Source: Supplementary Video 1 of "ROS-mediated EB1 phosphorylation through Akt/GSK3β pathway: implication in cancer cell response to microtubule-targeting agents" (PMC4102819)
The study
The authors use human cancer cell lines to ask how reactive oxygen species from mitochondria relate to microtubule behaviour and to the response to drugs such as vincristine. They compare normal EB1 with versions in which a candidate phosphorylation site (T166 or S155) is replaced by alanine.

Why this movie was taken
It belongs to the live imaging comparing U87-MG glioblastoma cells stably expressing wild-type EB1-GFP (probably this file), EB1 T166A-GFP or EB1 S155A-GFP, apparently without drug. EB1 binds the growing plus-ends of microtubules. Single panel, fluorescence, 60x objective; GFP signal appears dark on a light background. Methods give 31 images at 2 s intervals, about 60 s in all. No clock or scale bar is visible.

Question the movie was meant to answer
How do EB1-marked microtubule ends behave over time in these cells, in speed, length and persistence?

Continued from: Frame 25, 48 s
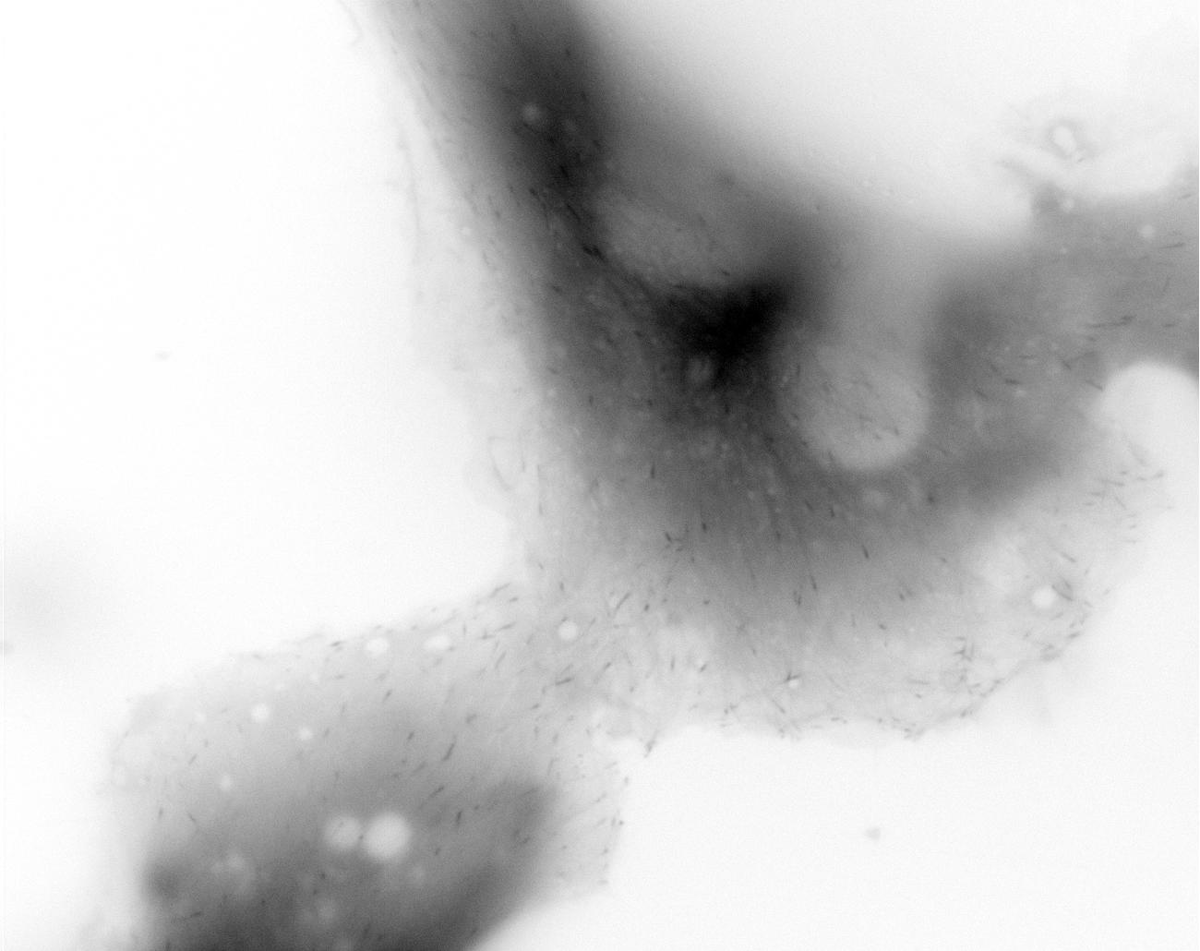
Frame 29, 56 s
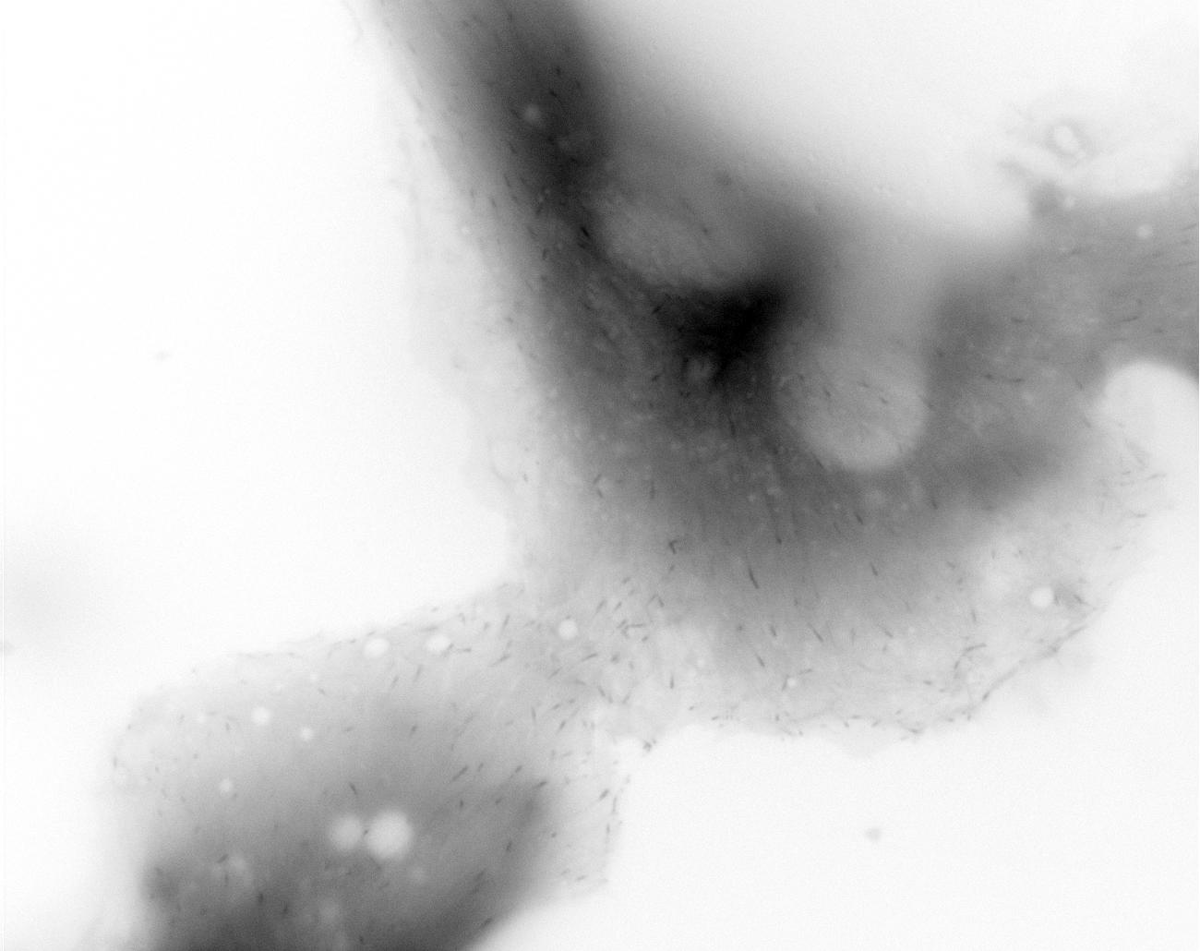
Growth remains persistent along the upper cell's radial paths, and several ends can share one route. Below the dense centre, two EB1 comets follow each other along one faint track at 52 to 54 s. By 56 s they have drawn together into what looks like a single long dash. Its length therefore comes from two growing ends in line, not from one unusually long EB1 zone. Other comets follow similarly oriented tracks, which fits repeated growth along shared routes.

Nearer the junction, the small crossing cluster is also made of separate ends. Its arms close into one compact spot by 54 s, and at 56 s a comet points outward from that place while another lies at an angle to it. The cluster as a whole hardly moves because ends pass through it; nothing shows that they stall on contact.

The lower cell still supplies aligned comets to the junction, where several with mixed angles are again present; the earlier thinning there may have been a fluctuation rather than a lasting decline. At the lamella margin, angled comets lie just inside an edge that now shows as a faint continuous line, probably a thickened rim or fold holding soluble EB1-GFP, so not all signal along the edge marks growing ends. The thin sheets beyond the lower lamella and the flank persist, still without visible comets.

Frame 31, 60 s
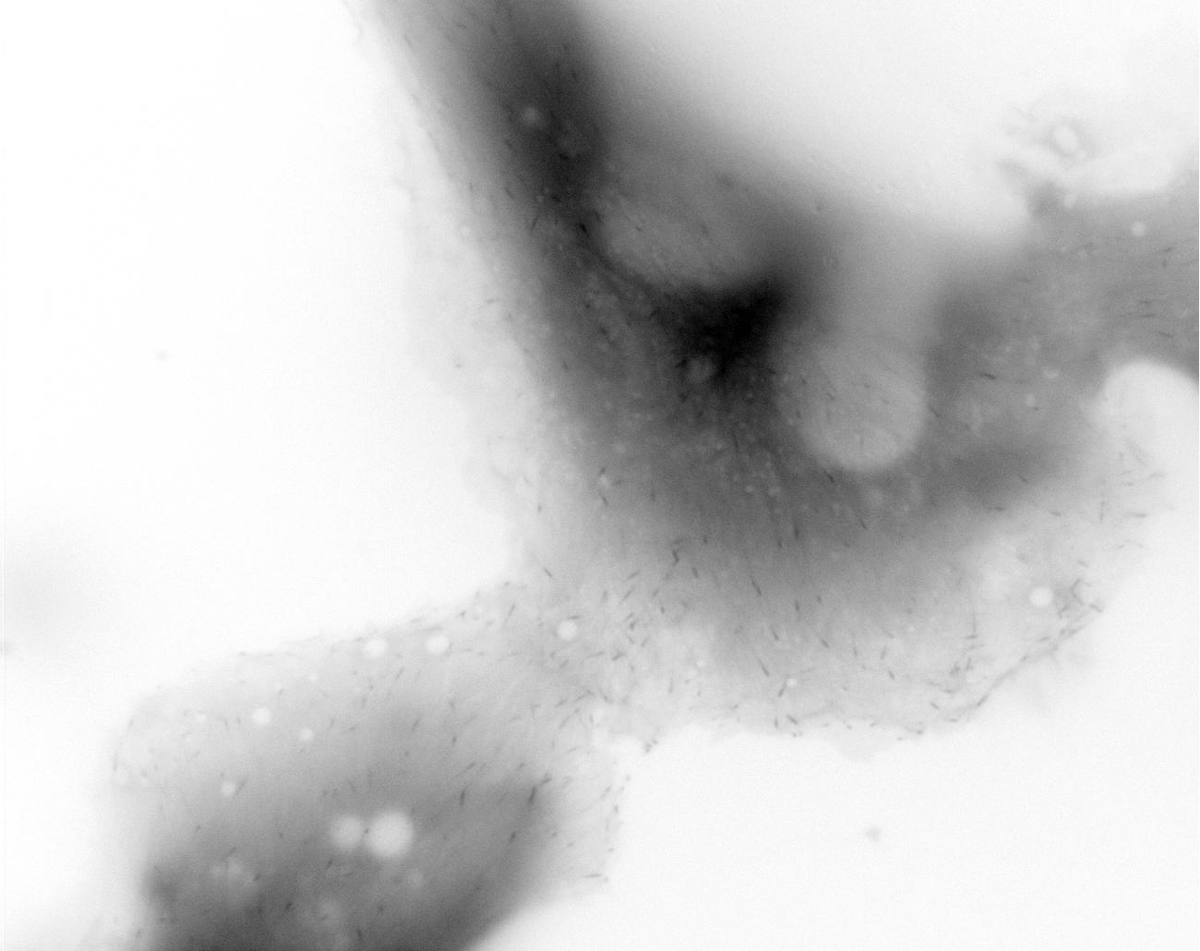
The upper cell continues to deliver growing microtubules to its lamella, where arriving ends lie at many angles rather than pointing straight out. Beside the EB1-excluding vacuole near the margin, comets form a conspicuous crossing cluster by 60 s over a patch of raised diffuse signal. A faint continuous line follows the edge itself, and a comet creeps along it, so some ends are probably bent along the cortex. The line as a whole is better read as a thickened rim or fold than as a row of comets.

Below the dense centre, the paired dashes keep advancing to 60 s at about the usual pace for these cells, while their signal weakens; fading or defocus explains this as well as slowing would. Nearer the junction, the comet leaving the crossing cluster also moves outward at an ordinary pace, which rules out a stall there.

The lower cell keeps its oblique array, and the compartment by its free margin, elongated earlier, is again nearly round, as expected if a merged compartment were relaxing. Microtubule turnover has continued throughout the minute, with ends covering roughly one comet length every 7 s. The main outlines have stayed in place, but thin comet-free sheets have spread from the upper cell's flank and lower lamella, so this cell is also protruding.

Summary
Both U87-MG cells continually rebuild their microtubule arrays. EB1-GFP, by file order probably the T166A form, marks recently added tubulin at growing ends and leaves as that lattice matures, so each comet reports local growth. At 0 s comets were numerous from the perinuclear region to the margins, and by 8 s nearly all had moved or been replaced. In the upper cell, ends grew mostly outward on roughly radial paths, probably from a centrosome in the dense central region. In the lower cell, nearly all tracked ends grew along one oblique axis toward the junction, probably guided by existing microtubules or actin, although the array's far end varied. One comet or chain of comets travelled along the lower cell's free margin toward the notch until about 46 s. The main outlines held, but thin comet-free sheets spread from the upper cell's flank, clearly from about 34 s, and from its lower lamella edge from about 40 s. Comets fade by roughly a quarter over the minute, as they do in the two companion movies, so bleaching is likely; allowing for that fading, their number does not fall.

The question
The movie answers this partly. Among comets followed for at least 6 s and moving clearly, the typical end covers about one comet length every 7 s (middle half of the ends, roughly 6 to 10 s). EB1 sites therefore last several seconds behind the tip, in line with a GTP-hydrolysis rate near 0.2 per second estimated in vitro (PMC7018511). Many runs lasted 12 s or more, and some 20 to 40 s, though ends following one track can look like one. Pace can change within a path: the signal below the dense centre crept from 26 to 40 s and then advanced at an ordinary pace to about 52 s, and the notch dash hesitated near 40 s and resumed. Long dashes can be two ends in line, as below the dense centre at 56 s. Clusters that seemed fixed proved to be ends passing through. Median speed here lies between those of the two companion movies, about 1.7 times one and 0.8 times the other if the scales match. With about one cell per movie, this cannot be assigned to the EB1 form. Absolute speed and length need a scale.

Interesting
1. The upper cell protrudes thin sheets past its comet-bearing margin, at the flank after a fold weakens and at the lower lamella edge from 40 to 60 s. A separate thin fold at its far edge goes from an open arc at 0 s to a closed ring with a pale centre by about 16 s, possibly a ruffle closing into a macropinosome. Confidence is moderate for the sheets and low for the macropinosome. Actin and membrane markers with fluid-phase dextran would test both.

2. By 52 to 60 s the lamella margin beside the EB1-excluding vacuole shows a faint continuous line with a comet creeping along it. The line is probably a thickened rim; cortical guidance of the comet is likely but unproven. Spectraplakin MACF1 is known to guide microtubule growth along actin (PMC3784444), so actin and tubulin co-imaging with MACF1 depletion would test it.

3. In the lower cell, a round EB1-excluding compartment by the free margin gains a small neighbour at 18 s, becomes elongated by 20 to 24 s and is nearly round again by 60 s. This could be docking and fusion followed by relaxation, or overlap in depth. Confidence is low to moderate. Confocal stacks with endolysosomal markers and a fluid tracer would separate these.

